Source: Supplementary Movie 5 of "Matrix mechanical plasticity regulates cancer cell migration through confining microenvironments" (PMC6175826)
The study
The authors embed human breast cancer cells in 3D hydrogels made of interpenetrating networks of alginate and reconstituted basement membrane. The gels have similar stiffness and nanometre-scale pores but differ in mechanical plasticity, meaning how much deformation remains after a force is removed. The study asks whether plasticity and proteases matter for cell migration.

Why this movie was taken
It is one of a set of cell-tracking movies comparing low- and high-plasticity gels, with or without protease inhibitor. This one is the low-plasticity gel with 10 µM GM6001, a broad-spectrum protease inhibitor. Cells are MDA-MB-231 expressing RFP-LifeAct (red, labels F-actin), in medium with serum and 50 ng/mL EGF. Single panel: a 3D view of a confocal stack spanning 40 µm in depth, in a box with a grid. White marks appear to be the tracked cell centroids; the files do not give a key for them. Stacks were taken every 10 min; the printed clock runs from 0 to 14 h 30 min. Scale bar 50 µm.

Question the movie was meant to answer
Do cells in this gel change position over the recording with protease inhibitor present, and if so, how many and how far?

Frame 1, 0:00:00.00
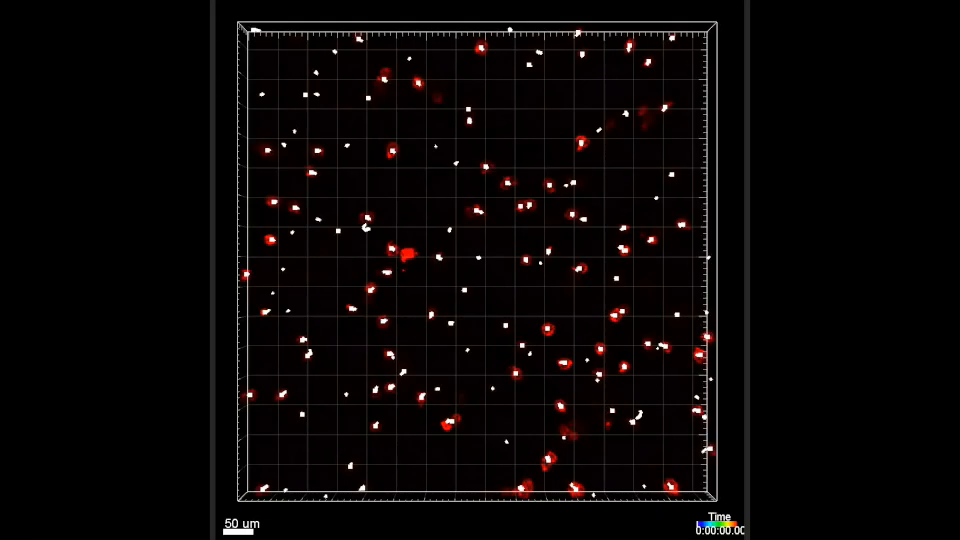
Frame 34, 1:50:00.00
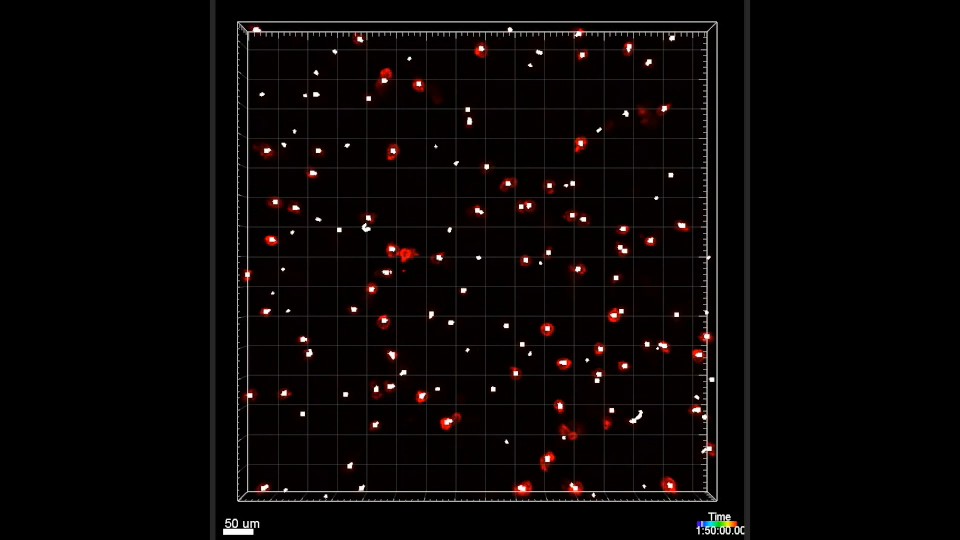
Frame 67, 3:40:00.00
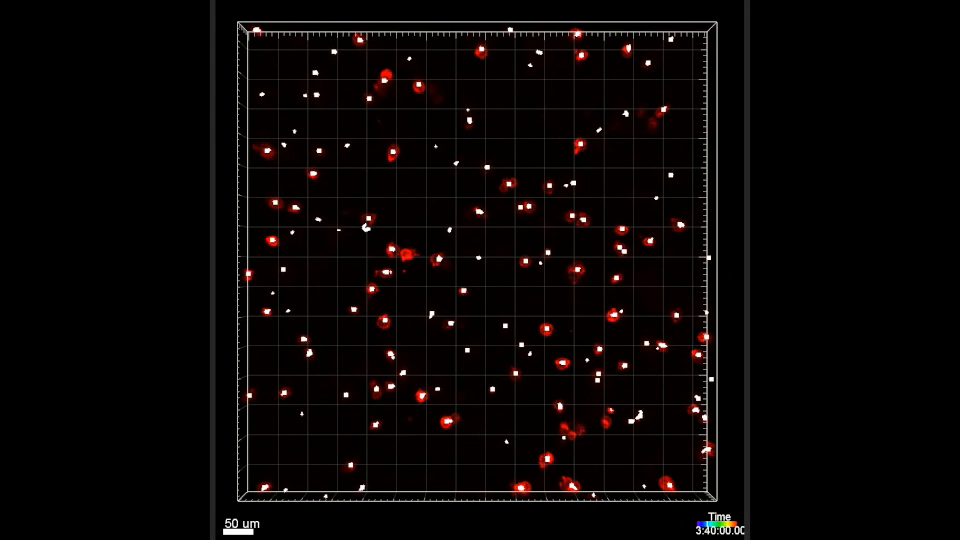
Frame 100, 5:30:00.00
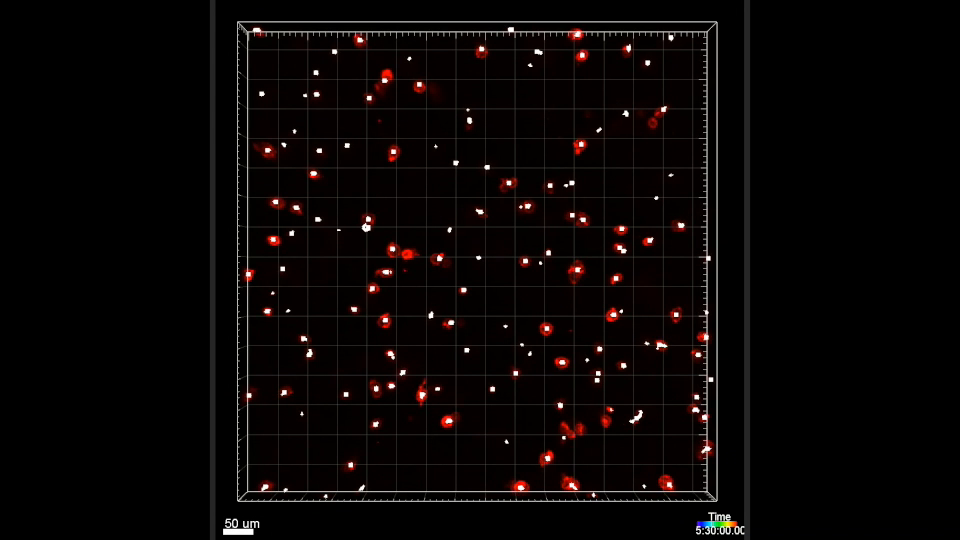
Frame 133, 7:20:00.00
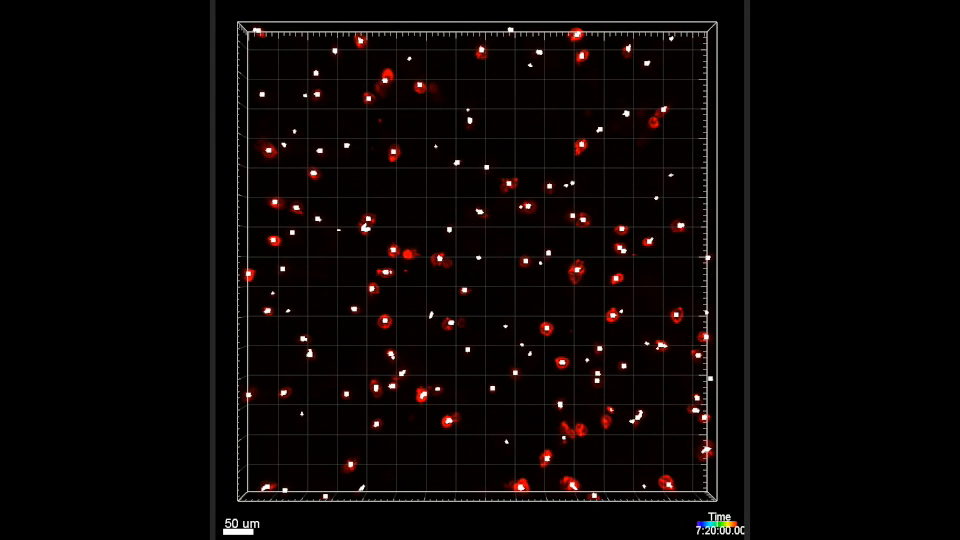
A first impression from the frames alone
Untracked LifeAct group shifts its actin signal by about one cell diameter. Frames: at 0:00-1:10 this group is two faint lobes. A third lobe is visible on the right by about 2:50-3:40. By 7:20-7:50 the right lobe is a distinct round body, and from about 11:00 it dominates while the left lobe is faint. From left to right lobe is roughly 25-30 µm, estimated from the scale bar. The only nearby mark sits below the group and does not follow it. Inference: a cell may have slowly moved its contents into an adjacent pocket, which would be the largest displacement in the movie and absent from the tracks. Equally, two or three cells may be leaving and entering the imaged depth. The answer that no cell migrates a diameter rests on tracked cells, so this region is the best place for a missed exception.

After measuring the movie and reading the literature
Apparent cell shift is separate bodies fading, appearing
A dim untracked cluster seems to pass its actin signal sideways by about one cell width, but the timing fits separate, nearly stationary bodies of which one appears and another later fades, as most cells in this field do, probably because they enter and leave the imaged depth.

What cannot be tested comes first: the movie has no side views and no nuclear label, so depth is inferred.

The pattern the reader saw is real in this one group. Left and right lobes lie about 27 µm apart; the right is nearly absent at the start and dominant at the end, while the left is faint after about 11 h.

One cell pouring itself into a neighbouring pocket does not fit. The right lobe gains 113 units between 3 and 7.5 h while the left changes by +3; the left loses 54 between 9 and 11.5 h while the right gains 4. The bodies coexist for hours, the displayed total doubles, and fitted centres move little. The right starts as a broad haze, becomes a small cap and then a full disc, as a rounded cell would when entering the imaged depth. That last step is inference.

Most of the field turns over too. With tracking marks masked, 55 of 90 blobs brighten in, 22 fade, 5 do both and 8 are steady. Seven of 21 adjacent pairs show one fading and one brightening, against 7.1 expected by chance: such a pair needs no transfer. A similar scene appears in Movie 2, without inhibitor, where an unmarked round body fades while a body about a cell width away appears. In one mover each from Movies 4 and 6, by contrast, a body travels along its track.

A field-wide contraction of 1.65-1.77% would equal a depth shift of about 21-22 µm if due to perspective, and elongated track marks are mostly radial. Several results limit this. Lateral gel shrinkage could contract the field. Movies 2 and 3 turn over heavily with little contraction. Near the group, 6 blobs enter and 6 leave. The left lobe brightens before fading, a rare class here (5 of 90), so a local change in that cell may contribute. Depth passage is therefore likely for the right lobe and only moderately likely as the whole story for the left.

Being untracked is ordinary: 9 to 11 unmarked blobs were found, and Methods exclude poorly segmented cells and cells in bubble voids. Which reason applies here is unknown. The paper already reports about 3% motile of 533 cells in this condition, so one missed mover would not overturn it. Neither the figures opened nor the passages read discuss this cluster. The nearest other paper opened, PMC6853323, reports nearly stationary round cells in collagen but no such shift.

Verdict: observation confirmed, transfer not supported, low interest.

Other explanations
1. One cell moves its contents left to right: about 3%. For: left fades, right dominates at the end, lobes touch. Against: right plateaus before left falls; total doubles; no body seen between moving across. In the two true movers examined (1 in Movie 4, 1 in Movie 6) a body is displaced along its track.
2. A local change in the left cell (shape, death, actin loss) with the right a separate cell entering view: about 25%. For: left rises then falls, a class of only 5 of 90 blobs. Against: no direct sign of death.
3. Real brightening of LifeAct in the right body, not depth: about 10%. For: turnover is not tied to contraction in Movies 2 and 3. Against: the haze-to-disc sequence.
4. A bubble void, so deliberately excluded: about 25%, compatible with the main account. Methods exclude poorly segmented cells and cells in voids; no bright field here, untested.
5. Cell division: about 2%. No rounding and splitting seen.
6. Splicing or saturation: unlikely; regular three-frame updates, lobes plateau near 180 of 255.

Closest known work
PMC6175826 (source, opened): same cells, gels and movie; reports rare motile LP + GM6001 cells and tracking exclusions; its Supplementary Fig. 7a shows a real transfer along a channel for one cell. It does not mention this cluster.
PMC6853323 (opened in part): nearest other paper opened. MDA-MB-231 with LifeAct-GFP in collagen, 20 min intervals over 15 h; in HT gels cells show very small displacements, and round cells are slowest. Same: stationary round cells. Differs: porous collagen, no untracked cluster or signal shift in the passages read.
PMC8743577 (not opened; search opening only): invasion through built microchannels.
The axial-drift search gave no direct match. What is left as new: nothing biological, only a note on reading this movie.

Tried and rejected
Simple centroid tracking for drift: centroids hopped (18 of 72 jumped over 13 µm), so replaced by patch correlation with a synthetic control. That control tests lateral scaling only, not depth.
Antiphase pairs as proof of shared drift: the first count (15 here) lacked a null; the masked recount is 7 of 21 and equals chance. Antiphase as a sign of transfer: in Movie 6 a 7.0 h/7.0 h pair was a tracked mover leaving beside a different cell appearing.
First turnover count (65, 26, 12 of 105, overlapping classes, marks could hide signal) replaced by a check.
Automatic peaks did not separate the middle lobe from the right one, so it rests on the fits.
Mark orientation is weaker elsewhere (medians 31-41 degrees).
A single common drift mechanism across movies: not supported (Movies 2 and 3 contract little).

